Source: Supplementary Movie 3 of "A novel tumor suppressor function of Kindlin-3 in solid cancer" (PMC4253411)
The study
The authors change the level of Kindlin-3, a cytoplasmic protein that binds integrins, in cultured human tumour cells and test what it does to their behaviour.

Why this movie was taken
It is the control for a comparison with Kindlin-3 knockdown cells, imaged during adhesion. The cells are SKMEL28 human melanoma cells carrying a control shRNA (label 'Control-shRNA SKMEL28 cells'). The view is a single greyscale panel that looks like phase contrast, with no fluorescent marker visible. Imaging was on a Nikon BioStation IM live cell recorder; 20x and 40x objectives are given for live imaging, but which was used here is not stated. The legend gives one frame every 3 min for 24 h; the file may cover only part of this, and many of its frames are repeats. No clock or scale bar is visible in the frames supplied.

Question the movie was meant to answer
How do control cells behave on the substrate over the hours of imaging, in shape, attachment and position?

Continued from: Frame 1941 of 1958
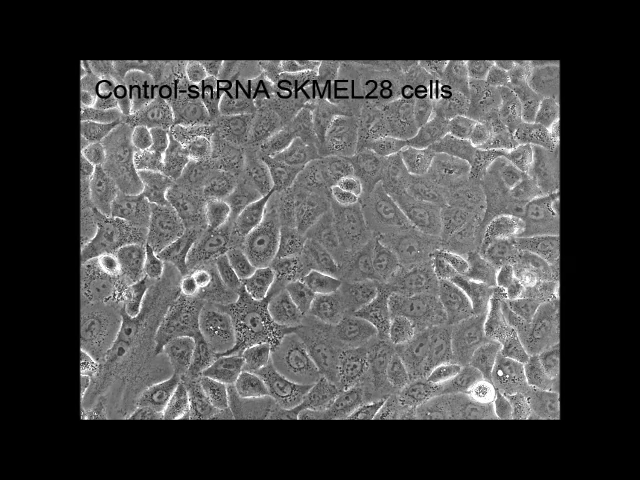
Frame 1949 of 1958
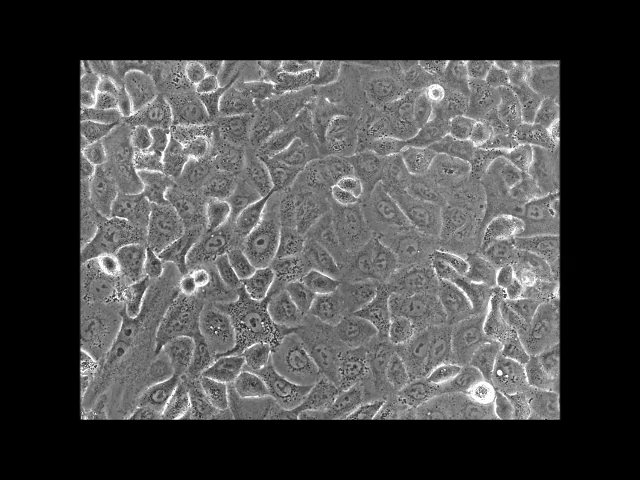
The sheet is essentially in a holding state over this short interval: flat cells keep their borders and visible nuclei, and no cell clearly rounds up, divides or respreads. Because the movie contains many repeated frames, probably only minutes of real time pass, too little for the slower cycle of adhesion loss and recovery.

The two domed daughters near the top centre remain pressed along their shared border, while the slender cell's daughters stay bright and compact. Their integrin adhesions may be re-forming, but not enough to flatten either pair yet. The folded cell right of centre shifts its margin slightly, so edges still adjust while bodies stay put. The bright lower-right cell remains round.

A haloed sphere near the upper right appears only because the label no longer covers it, so it cannot be counted as newly rounded; mitosis, weak attachment and death all remain possible.

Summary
SKMEL28 cells adhere when integrins, supported inside the cell by talin and kindlins, grip matrix while actin pushes the margin outward and myosin pulls back. That molecular account comes from other work; the movie shows the shape changes. At frame 1, round, knobby and flattened cells sat in islands, with roughly 40% of the field still clearly bare. By frame 153 most had flattened, with ruffled margins advancing and some extensions failing, and bare substrate had about halved. Spreading, movement and division left only gaps by frame 653 (about 2% bare), a slit by frame 1201 and almost nothing by frame 1381. Meanwhile, spread cells repeatedly rounded up, divided and usually respread. One cell completed this whole cycle between frames 1381 and 1609. At frame 1949 the sheet was nearly continuous, with a few bright, round cells. The file holds about 196 distinct images. At the legend's 3 min each they cover about 10 h, putting frames 653 and 1201 near 3 and 6 h; if they were thinned from the full 24 h, those frames fall near 8 and 15 h. No clock decides between these.

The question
Control cells mostly change from round to flat, stay attached and slowly fill the substrate, with edges remodelling faster than bodies travel. The area of bright halos, a rough sign of rounded cells, falls about fourfold by frame 501 and then levels off, as mitotic cells replace late-adhering ones. Frames 1, 153 and 653 show spreading and gap filling; frames 781 to 1941 show attachment lost at mitosis and usually regained. Displacement is mostly modest: traced nuclei of spread cells shifted by less than about one rounded-cell diameter over some 90 images, but the far-left giant cell travelled several into open space. The movie answers clearly for shape, and partly for attachment and position: phase contrast reveals neither adhesions nor adhesion strength, some cells were already spread at frame 1, and the scale bar is not legible. In the paired Kindlin-3 knockdown movie the field starts sparser (about 60% bare) and is still about 36% bare at frame 653 and 21% at the end. That direction fits weaker adhesion, but starting density and division differ too, so the comparison does not isolate Kindlin-3.

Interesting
1. Daughters respread at very different speeds, even as siblings. Of the pair born by frame 41, one spread by frame 101 and the other only near frame 221. Of the central pair born near frame 970, one flattened within the next 23 or so images while the other stayed a bright sphere until about frame 1550. In other human cells, kindlin-1 and -2 are degraded at mitotic entry, and kindlin-2 returns after exit (PMC9106588), so slow return of a kindlin could delay spreading; blocked access to matrix or damage are alternatives. The variation is certain, its cause is not. Test: follow siblings with tagged kindlins, paxillin and an active-integrin reporter on patterned matrix.

2. Division continued after the sheet nearly closed (frames 1381 to 1941), suggesting weak contact inhibition of proliferation. I am sure of the divisions, moderately sure of the meaning, because arrest could come later. Test: measure FUCCI and EdU against local density, with YAP localisation.

3. The giant far-left cell shows two nuclei that travel together inside one outline from about frame 441 to 1501, and it was not seen to round up. It is probably a binucleate, perhaps polyploid cell left by failed cytokinesis or fusion; overlapping cells remain possible. Confidence is moderate. Test: label DNA and membrane, measure ploidy and trace lineage.

